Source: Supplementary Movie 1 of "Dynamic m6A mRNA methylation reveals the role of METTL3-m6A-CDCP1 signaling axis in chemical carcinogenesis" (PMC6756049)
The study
The authors grow human cell lines with chemical carcinogens, compare the RNA modification m6A in normal and transformed cells, and test what the m6A methyltransferase METTL3 and the membrane protein CDCP1 do in cell behaviour.

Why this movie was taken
It belongs to a set of scratch assays comparing Cd-SV-HUC-1 cells with METTL3 or CDCP1 knocked out by CRISPR with their control. Cd-SV-HUC-1 are human uroepithelial SV-HUC-1 cells kept in 10 µM CdCl2 for 8 weeks, then 2 weeks without cadmium. This file is labelled "V2", presumably the empty lentiCRISPRv2 vector control; the paper does not spell this out. A confluent layer was scratched with a pin tool and imaged in phase contrast in an IncuCyte, one scan per hour. Single panel; the printed clock runs from 0:00 to 20:00 (hours:minutes). There is no fluorescent marker: the yellow and blue tints are presumably software overlays marking wound regions, but the paper does not define them. No scale bar.

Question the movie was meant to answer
How do the edges of the cell layer and the scratched area behave over 20 h in these control cells?

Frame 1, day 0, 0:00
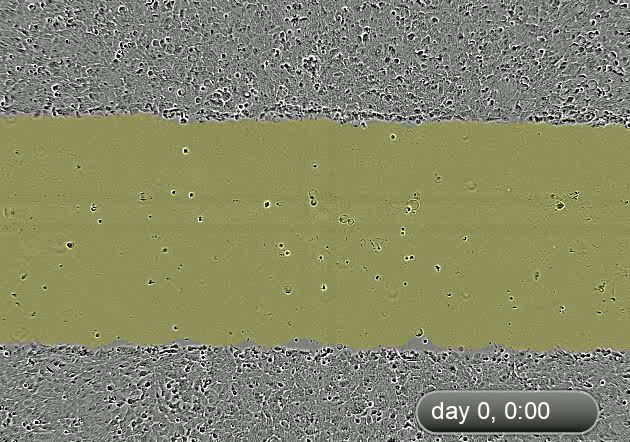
Two sheets of cadmium-exposed human uroepithelial cells face each other across a strip from which the pin has just torn their neighbours. Until then each cell was hemmed in by others, held to them by junctions and to the dish by integrin adhesions. In other epithelia, losing neighbours on one side releases this confinement, and wound signals such as calcium waves and EGFR-ERK activity turn edge cells toward the gap (for EGFR-ERK in MDCK cells, PMC8548211). They extend Rac-driven lamellipodia, grip the substrate and pull followers behind them, while division adds cells more slowly. As the presumed empty-vector control, these cells should retain METTL3 and CDCP1, so their advance sets the baseline for judging the knockouts.

The lower sheet already seems to be responding: several smooth, flat lobes without cell texture reach past its margin, probably early lamellipodia, which suggests that some minutes have passed since the pin. The upper margin shows little of this. Both margins otherwise still follow the pin's path. Compact, refractile cells and fragments line them, especially the upper one, probably cells crushed or pushed back by the pin. Behind them the layer is dense, with many rounded cells that could be mitotic, dying or loosely attached; phase contrast alone cannot say. The gap, about half the field's height, holds only scattered round bodies and fragments, probably dislodged cells and debris, so closure must come mainly from the two margins.

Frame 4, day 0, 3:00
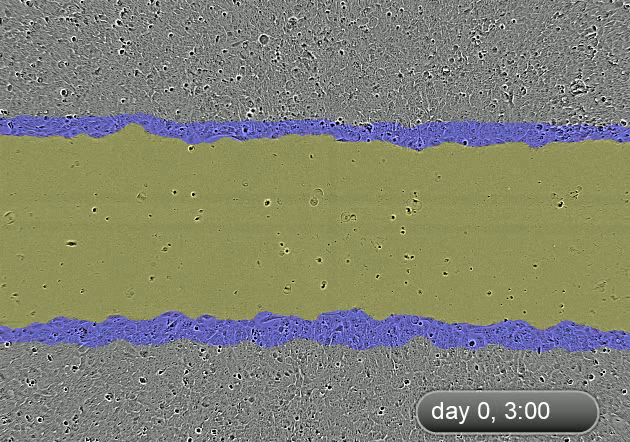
Both sheets have begun collective migration, narrowing the gap by about a fifth in three hours. The lower front gains about twice as much as the upper in the first hour and the upper catches up in pace later, perhaps because the crushed cells along it first had to clear or respread. Within that hour both sheets also lose much of their refractile, rounded look while bodies in the gap stay sharp, so cells have probably flattened or loose ones washed off. Smooth, flat lobes, probably lamellipodia, appear first; by 3:00 cell outlines fill the new strips. The tinted strips thus appear to mark ground covered since scratching.

Cells behind the old margins move too. Those just behind them shift toward the gap at about a third of the front's pace above and somewhat more below, while the deepest rows in view hardly move, especially above. Debris on the dish stays still, so this is tissue movement: edge cells go first and pull on near neighbours. The fronts stay continuous, and no cells visibly break away, which suggests that junctions still couple leaders to followers. The lobed margin probably reflects uneven traction. Spreading and migration explain this advance better than division, which is too slow to supply it in three hours. Most bodies in the gap stay put without spreading, and the lower sheet has reached one of them.

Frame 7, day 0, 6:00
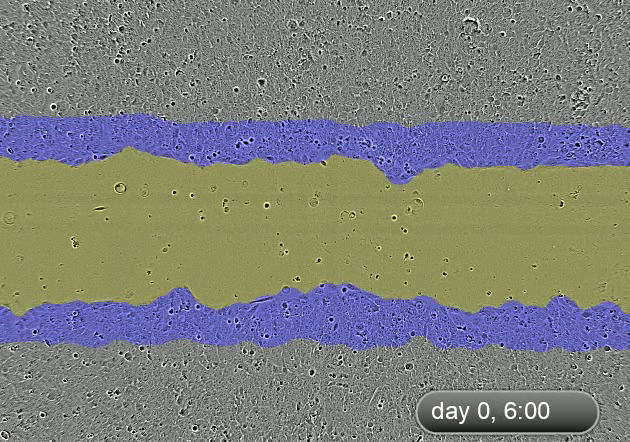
Both sheets keep migrating at a roughly steady pace, taking the gap to about three-fifths of its starting width. The upper front now advances slightly faster than the lower, as the refractile cells along its old margin become sparser. This fits, but does not prove, the idea that crushed cells had delayed it.

Movement is spreading backward through the upper sheet: cells just behind its old margin now travel at over half the front's pace, and the deepest rows in view, almost still before, have started to drift toward the gap. Edge cells are thus probably drawing in followers row by row through their junctions.

The fronts are also becoming less even. A slight bulge on the upper margin grows into a blunt finger, mostly between 4:00 and 6:00, with a smooth, flat tip and cell outlines filling its base. This is probably a leader lamellipodium pulling coupled followers. In other epithelia, Rac activity and traction concentrate at such tips, while contractile actin cables restrain the flanks. A broad lower lobe also persists, and an elongated cell beside it lies along the margin, perhaps under tension.

No tears are visible behind either front. The lower front reaches more of the bodies in the gap, most of which remain in place without spreading.

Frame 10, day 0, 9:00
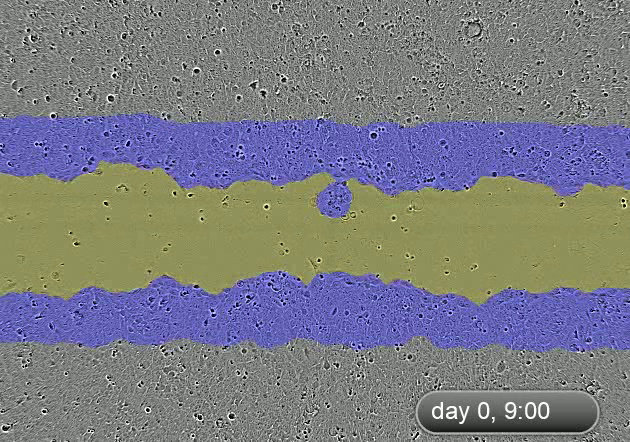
Both sheets keep closing in, leaving the gap a little under half its starting width, but closure is about a quarter slower than in the previous three hours: roughly 5% of the original width per hour instead of 6%. The fronts are still far apart, so contact cannot be the brake; the growing number of followers to be moved might be. The upper front again gains somewhat more ground than the lower. The finger noted at 6:00 has not run ahead: its tip advances only about half as far as the flanks, which catch up and largely absorb it. Its leader role was therefore brief, with neighbours probably generating comparable traction themselves.

Two abrupt changes look less like migration. A granular cluster appears near the upper front by 8:00, with no path from either sheet, and stays nearly in place as that front reaches it; it is probably a floating clump of cells or debris that settled. At 7:00 a group of rounded bodies is suddenly present just ahead of the lower margin, producing a steep lobe that then barely advances while the sheet fills in beside it; this too is probably a settled clump rather than a fast protrusion. The overlay counts both as covered, so, contrary to my 3:00 note, tinted area is not purely migrated ground.

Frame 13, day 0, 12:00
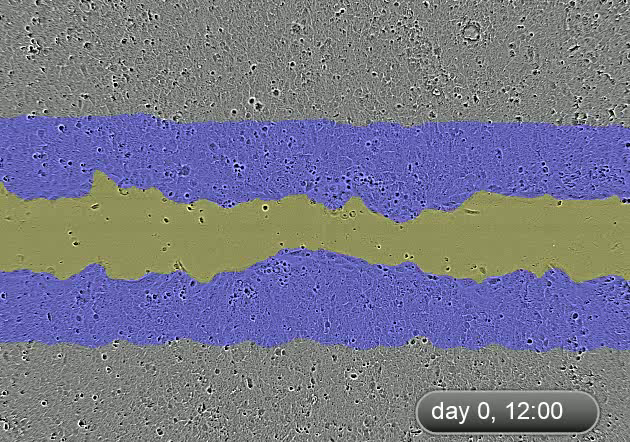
Both sheets keep migrating at about the same pace, so the gap is now a little under a third of its starting width. The upper front's lead in speed is gone, which suggests that any early delay there has passed. The fronts have not met.

The upper sheet, which had just touched the granular cluster at 9:00, broadens that contact by 10:00 and has flanked and largely absorbed the cluster by 12:00, while the cluster's far side barely moves. Its passivity supports a settled clump rather than a leader group. Just beside it, a blunt bulge of the upper front advances faster after 10:00, probably through stronger local traction.

Two notches in the lower front fill in quickly, leaving a smooth central dome edged by elongated cells lying along the margin. Contractile actin cables could draw such notches forward, as in other epithelia, where concave edges favour cables and convex edges favour crawling (PMC12527913), but crawling alone could also fill them.

A few bodies in the gap now look like living cells. One rounded body near the upper front lengthens and shifts by about its own length, and by 11:00 a slender body appears near that front, perhaps a settled or detached cell; its origin is not visible.

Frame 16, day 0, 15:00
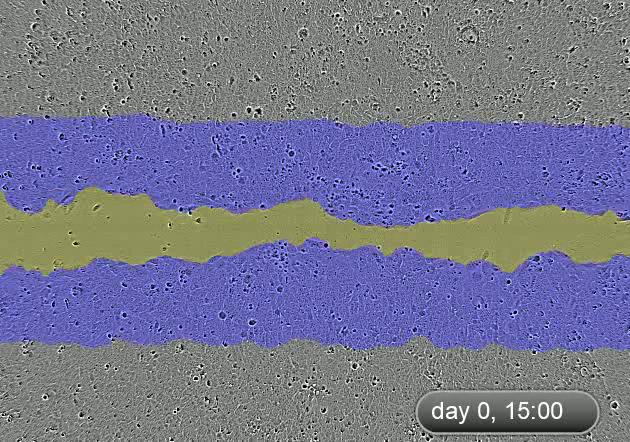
Both sheets keep migrating and leave about a fifth of the original gap, but closure is about a third slower than in the preceding three hours. The lower front now gains slightly more ground than the upper. The fronts have not met, so contact inhibition between them cannot explain the slowing. It is also uneven: at the end of the field with one of the widest remaining gaps, the lower front almost stands still. Cells behind the old upper margin slow as well, so the whole sheet is losing pace, not just its edge; less effective traction, crowding or tension might explain this.

The upper bulge loses its lead. The notch between it and the granular cluster fills by 13:00, then its tip almost stops while the flank beyond keeps advancing, leaving a broad, smooth front nearest the lower sheet. As with the earlier finger, leadership here is temporary and neighbours make up the distance.

The lower front does the opposite in one place: from 13:00 a notch barely moves while lobes on both sides advance and deepen it. Rapid notch filling is therefore not general, which weakens my 12:00 suggestion of cable-driven closure and favours uneven crawling. By 15:00 a slender cell or process juts into the gap from each front near this notch, so single edge cells can reach out locally. Cells still fill the ground behind both fronts without visible tears.

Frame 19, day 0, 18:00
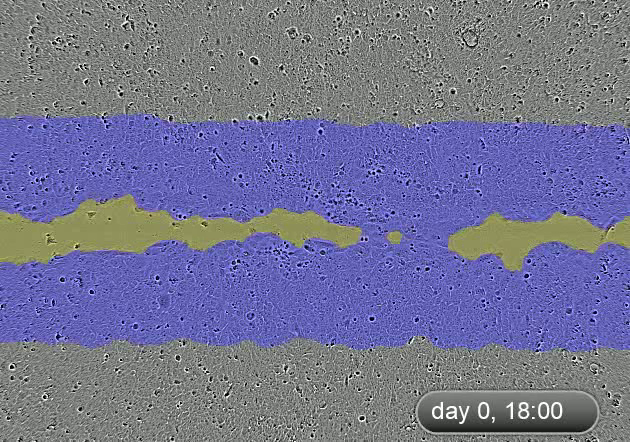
The opposing sheets make their first contact between 17:00 and 18:00, so migration starts to give way to sealing. They join where the upper front's broad bulge had come nearest, enclosing a small hole. Closure otherwise continues at roughly the 15:00 pace, leaving about an eighth of the original gap.

The new bridge is smooth and faintly streaked, with few cell outlines, so flat lamellipodia probably meet before cell bodies follow; the overlay may also count a sliver of bare substrate as closed. In other epithelia, such contact lets cadherin junctions form and stops protrusion at the shared border (contact paralysis, PMC7140442), but neither is visible here.

One cell appears to leave the sheet. At 16:00 a spread, dark cell sits at an upper lobe's tip; at 17:00 a slender cell with a long trailing process lies out in the gap, beside debris that had not moved for hours, and by 18:00 a branched cell lies closer to the lower front. With hourly frames its identity is probable rather than certain, but single-cell crawling now accompanies sheet migration.

The lower notch noted at 15:00 stays pinned at its base. By 18:00 its sides draw closer and steepen, so it is filling sideways rather than being pulled forward, which still argues against strong cable tension. At one flank of the field the fronts almost meet beside a slender body, without clearly joining.

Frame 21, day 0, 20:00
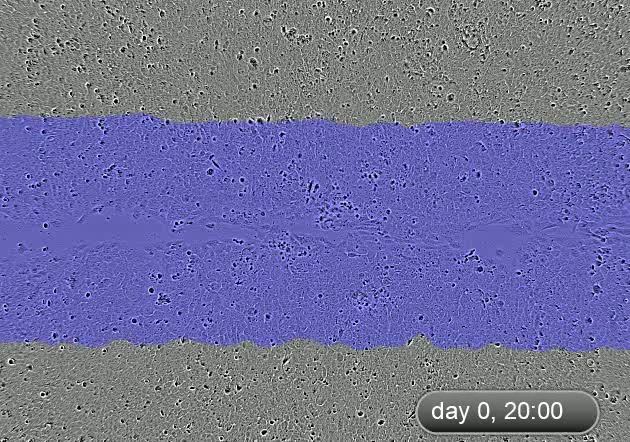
The sheets are sealing segment by segment, but the wound is not fully closed at 20:00. By 19:00 cells fill the small enclosed hole, and the fronts join at the flank where they had nearly touched. Elongated cells and streaks then lie along parts of the seam, consistent with flat edges meeting and stretching along the join, although junctions themselves cannot be seen. The branched single cell noted at 18:00 appears to reach the lower front by 19:00.

The overlay now counts the whole strip as closed, yet a smooth band without cell outlines persists where the widest gap was, and another patch where the lower notch was pinned. Together they have nearly the extent that looked cell-free at 19:00, roughly 7 to 8% of the original gap by texture. A sudden jump in migration is therefore unlikely: the fronts advanced only modestly by 19:00, and the band's cell-textured borders lie close to those fronts. These areas are probably mostly bare substrate, perhaps with thin lamellipodia too flat to resolve. The control's 20 h baseline is therefore near-complete closure by largely coherent sheets, and the tint overstates the final hour.

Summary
Cutting the uroepithelial layer gave the cells at its new margins free space, and they migrated into it as two coupled sheets. Flat lobes, probably lamellipodia, led (a few were already out at 0:00 on the lower side), and cell bodies filled in behind. Cells behind the old margins moved as well, first those nearest the gap and, from 3:00 to 6:00, the deeper rows of the upper sheet too, so the edges drew followers along. Both fronts were moving within the first hour and took the gap to about three-fifths of its starting width by 6:00, just under a third by 12:00 and a fifth by 15:00. By 15:00 the two sheets had covered nearly equal ground.

Leadership kept changing: an upper finger grew by 6:00 and was absorbed by 9:00, and a later bulge stalled while its neighbours caught up. Closure slowed in two steps, by about a quarter after 6:00 and about a third after 12:00, both before the fronts had met. They first touched between 17:00 and 18:00, then sealed segment by segment, with elongated cells along parts of the seam by 20:00. One cell probably left the upper front after 16:00 and crossed the gap alone. Smooth patches without cell outlines remained, roughly 7 to 8% of the original gap. Junctions, traction and Rac activity are inferred from other epithelia; phase contrast shows none of them.

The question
In these control cells, the edges advance from both sides as continuous, lobed fronts, and the scratch is nearly but not fully closed at 20 h. The movie answers this clearly for edge behaviour: 0:00, 6:00, 12:00 and 15:00 show the steady narrowing, and 20:00 shows the joined seam. It answers only partly for final closure, because the overlay counts the whole strip as closed while a band and a patch look cell-free. Alone it cannot show what METTL3 or CDCP1 contributes. In the companion knockout movies, with gaps of similar starting width, about 35% (METTL3) and 24% (CDCP1) stays open at 20 h, but these are single fields and replicate wells are needed. Division was not measured, so its share over 20 h is unknown, and speeds lack a scale.

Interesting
First, closure slows from 6:00 and more from 12:00, before contact, and cells behind the upper margin slow after 12:00 too. The METTL3-knockout field also slows while its gap is wide open, so meeting fronts are not needed. Follower tension, crowding or weakening traction could explain it. I am fairly sure of the slowing in this one field, but not of its cause. Replicate wounds, traction force microscopy and a division blocker would test it.

Second, leaders are short-lived: the finger at 6:00 and the bulge at 12:00 both lose their lead. Leadership may be a passing state rather than a cell type; in MDCK sheets leaders are often replaced by cells just behind them (PMC8548211), and followers help select leaders by pulling on them (PMC6110746). I am fairly sure of the shapes but not of the cells, which were not tracked. Sparse nuclear labels with a Rac biosensor would show whether leaders swap places or lose activity.

Third, one lower notch stays pinned from 13:00, and a smooth patch remains there at 20:00. Scratched matrix could hinder adhesion, or edge cells there could be damaged. I am sure of the delay and unsure of the reason. Staining the matrix and viability, or using a removable barrier instead of a pin, would separate these.

